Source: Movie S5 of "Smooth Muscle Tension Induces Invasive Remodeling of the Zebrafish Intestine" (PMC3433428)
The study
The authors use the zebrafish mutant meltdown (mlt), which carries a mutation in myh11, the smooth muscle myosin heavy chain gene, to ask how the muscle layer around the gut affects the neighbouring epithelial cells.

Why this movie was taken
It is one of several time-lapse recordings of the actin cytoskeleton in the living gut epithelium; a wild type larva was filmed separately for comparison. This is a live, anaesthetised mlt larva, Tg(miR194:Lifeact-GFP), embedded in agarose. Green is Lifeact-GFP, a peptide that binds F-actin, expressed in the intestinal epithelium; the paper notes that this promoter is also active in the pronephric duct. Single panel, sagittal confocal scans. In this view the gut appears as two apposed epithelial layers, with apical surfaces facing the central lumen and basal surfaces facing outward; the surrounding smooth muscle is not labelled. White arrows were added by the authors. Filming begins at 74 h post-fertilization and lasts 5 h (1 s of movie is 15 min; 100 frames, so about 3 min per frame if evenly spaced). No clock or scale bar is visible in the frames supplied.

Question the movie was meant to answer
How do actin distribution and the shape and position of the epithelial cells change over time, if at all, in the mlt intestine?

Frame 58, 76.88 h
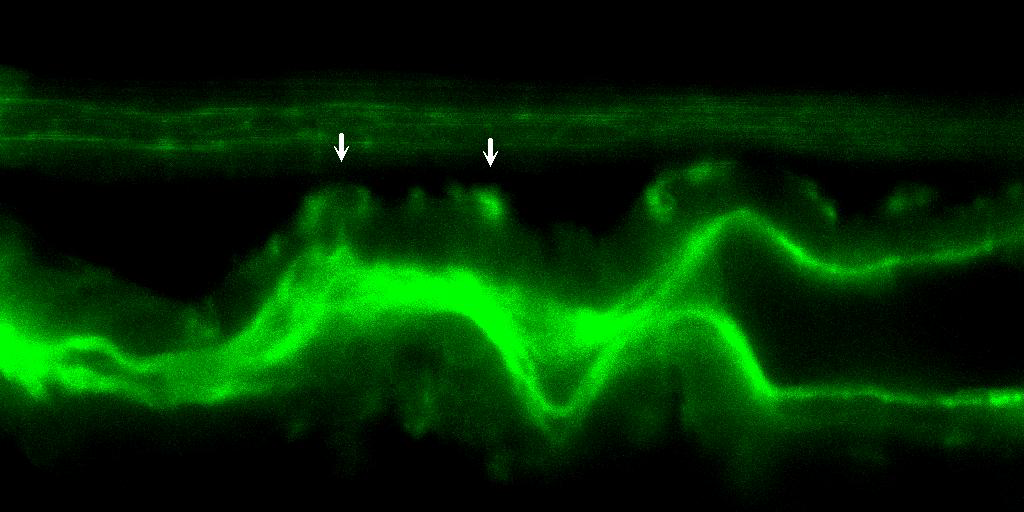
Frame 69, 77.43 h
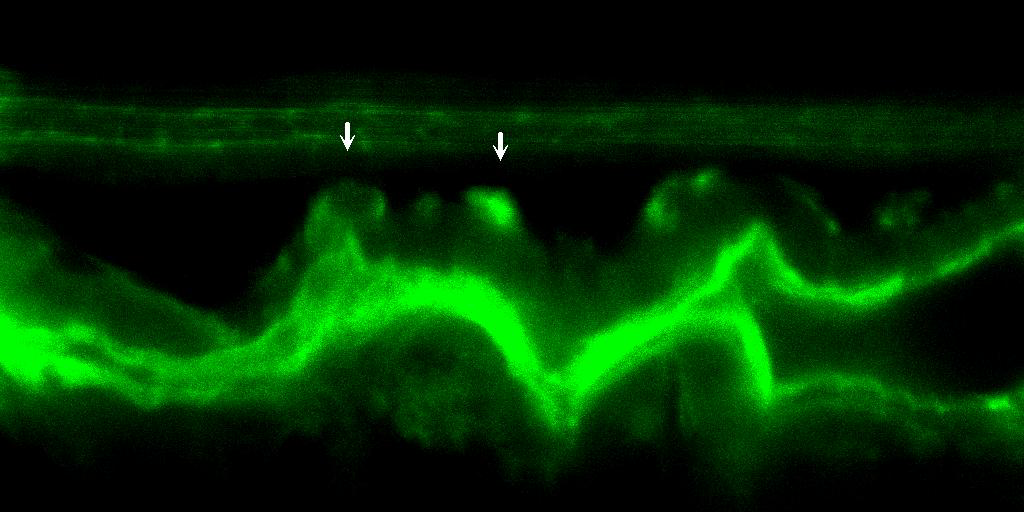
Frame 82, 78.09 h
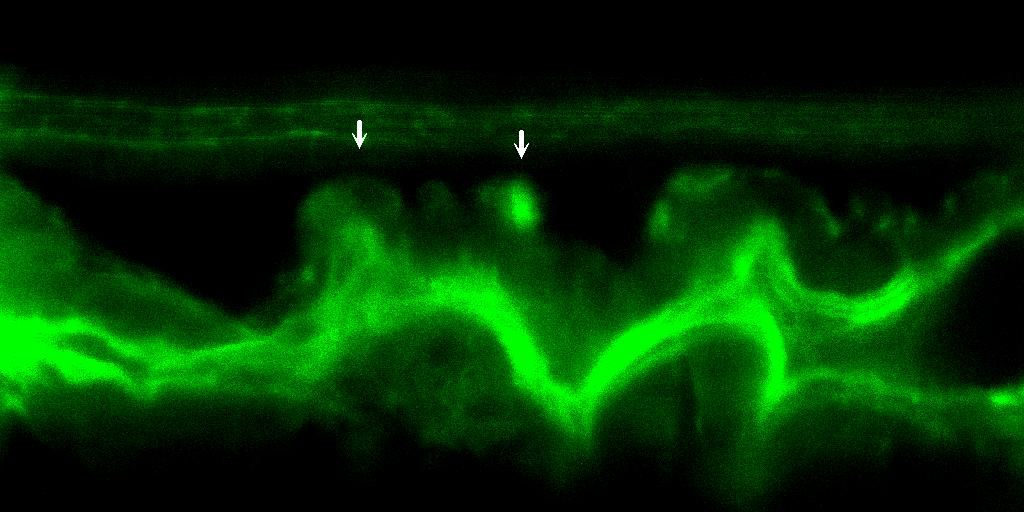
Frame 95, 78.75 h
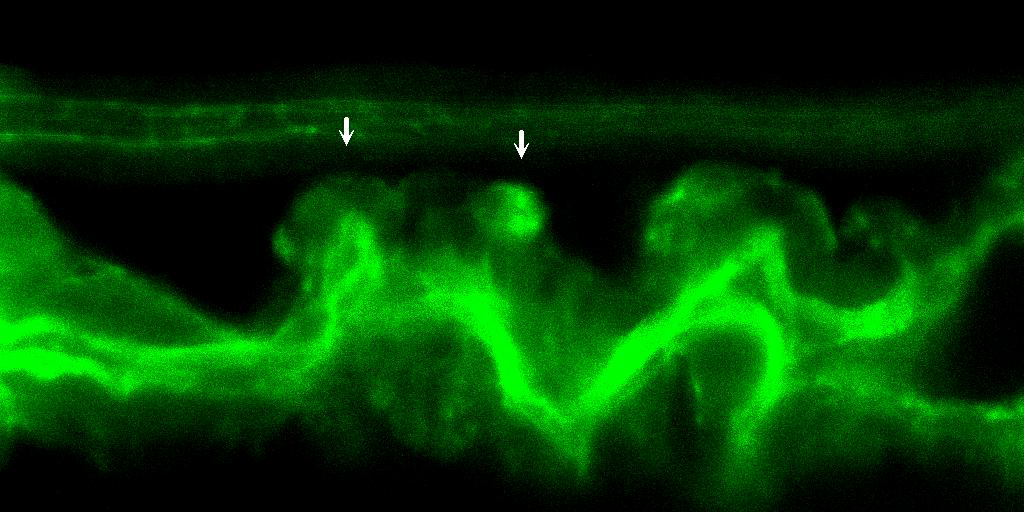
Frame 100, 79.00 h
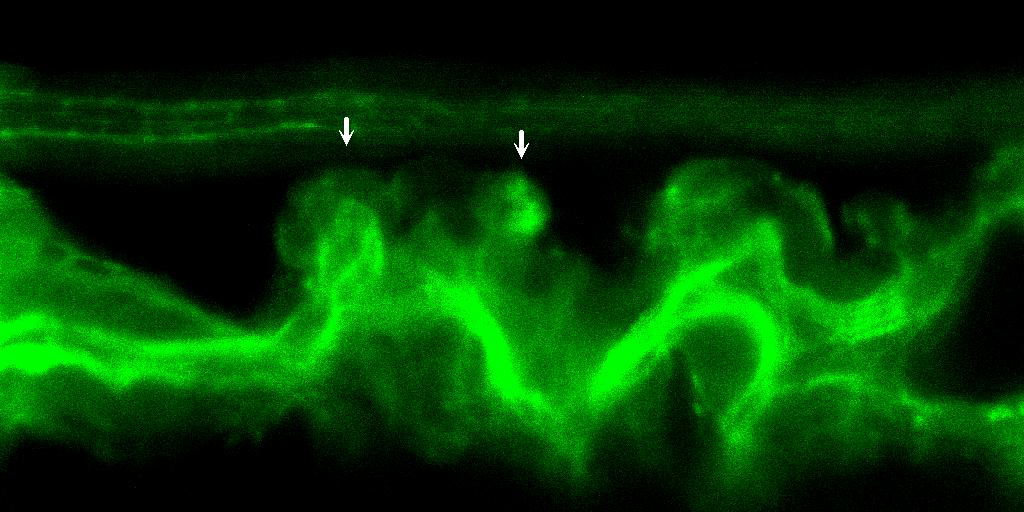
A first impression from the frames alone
Apical actin drawn toward the basal side: spike, two-limbed loop, then stalked oval ring. Frames show an apical spike under the dome by about 76.9 h, a lasting two-limbed loop continuous with the apical belt by about 78.3 h, and an oval outline with a dimmer centre on a stalk at 79.00 h. Known mlt descriptions centre on basal protrusions and invasion. Here the apical surface appears to follow the basal bulge. Inference: the cell group may bulge as a unit with its apical membrane attached, forming a pocket that could pinch off as a microlumen or cyst. A rounded cell cortex or converging lateral cortices remain possible.

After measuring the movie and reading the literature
Gut lining may fold outward beneath one bulge
In one bulge of one zebrafish larva with a mutation in gut muscle myosin, bright actin joined to the inner face of the gut lining rises outward and forms a loop, which may be an outward fold of that surface, although without depth or surface markers a rounded cell cannot be excluded.

What could not be tested comes first. The claim that the loop is an apical pocket needs an apical marker, a luminal dye and depth, and this movie has none. The one available test, whether the dim centre stands out from background, came out against: its depth lies within the range of random windows, and similar persistent spots occur in other mutant and wild-type tissue.

The observation itself holds, in 1 of 2 arrowed domes of one larva. In the meltdown gut, epithelial cells make basal actin protrusions and leave the layer. Under the first arrowed bulge a spike rises from the apical belt from about frame 56. At four thresholds its tip climbs to frame 96, about 39 px, while the neighbouring contour stays level and the basal cap rises about 18 px. The duct above shifts 3 px or less vertically, so whole-animal drift is not the cause. By frames 86-88 it has two limbs around a dimmer centre. Saturation falls meanwhile. The second arrowed dome shows no such loop.

Two details of the first reading need correcting. The oval is clearest at frames 88-98, and its roof is weak at frame 100. The stalk neither thins steadily nor breaks, so pinching off has no support.

I favour an outward apical fold, at about even odds. The limbs run into the belt and are almost as bright. A second site in this movie shows a two-limbed peak that is plainly an apical fold over an open lumen. Its tip, however, does not advance while the peak sharpens, so there the flanks fell inward. It supports the geometry, not outward pulling.

The main rival is a rounded cell with a bright cortex on the belt; Movie S3 contains something like it. A ridge tilting through focus may contribute, since the adjacent belt dims. Spikes alone mean little, as a tks5-morphant mutant without detected invasive cells has them. The sequence repeats fully in 0 of 3 other Lifeact time-lapses; S4 has a blurred partial parallel. Muscle contraction pinches the mutant gut in Movie S8, but as a cause here it is untested.

Later published sections show bright loops in displaced cell groups (Figures 5E, 1H). A 2016 paper says invading cells stay attached and so form cysts. What is left as new is a possible early step, seen once.

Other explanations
1. Rounded cell cortex or thickened lateral cortices in the bulge, sitting on the belt (about 0.3). For: S3 frames 80-100 show such an outline on an apical mound; Fig 3I marks rounded invasive cells; lateral actin columns already link cap and belt at this dome in f24-52. Against: limbs are nearly belt-bright (up to 243 at y 275) and grow from the belt.
2. A fold ridge tilting or drifting through focus, with no real outward movement (about 0.18). For: adjacent belt dims as the spike rises. Against: cap rises over the same period and the duct is nearly still vertically. It could add to any reading.
3. Bleaching, saturation or repeated frames (about 0.02). Saturated pixels in the crop fall from 5.0% to 0.3-0.9% while the loop appears; no repeated frames.
4. An ordinary apical spike unrelated to invasion: Fig 3H shows tall spikes in a tks5-morphant mlt gut in which the authors detect no invasive cells. This explains the spike but not the later loop, and can coexist with the best reading.

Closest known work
Nearest: PMC4892660 (opened, passages): invasive mlt cells do not detach from neighbouring epithelial cells, and so the mutants develop large cysts. Same idea of attached cells leaving as a group. Left as new: only a time course of apical-belt actin rising into a loop in one dome.
PMC3433428 (opened): same mutant and movie; cysts and later bright loops shown; their origin not described in the passages read.
PMC8664939 (opened, passages): KRas basal extrusion in zebrafish epidermis severs the apical membrane; here the belt-linked actin stays attached. Different tissue.
PMC9545526 (abstract only): de novo apical domain in Drosophila midgut, not a fold of existing surface.
PMC13035062 (abstract only): medaka mypt1 mutant, ectopic epithelial F-actin and gut atresia.
Wallace 2005 (Dev Cell 8:717), the original cystic expansion paper, not found in the searchable collection and not read; it could already contain this.

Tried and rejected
Hole depth and persistence as proof of a lumen: came out against. Apical-contour prominence (median maximum S5 72 px, S3 41, wild-type S6 8) shows only that the mutant contours are corrugated; its maxima lie elsewhere. The belt-relative apex tracker failed in several frames at the second site, so that site has no fixed-threshold track. Horizontal duct registration unreliable. Pinch-off: no support from stalk width.

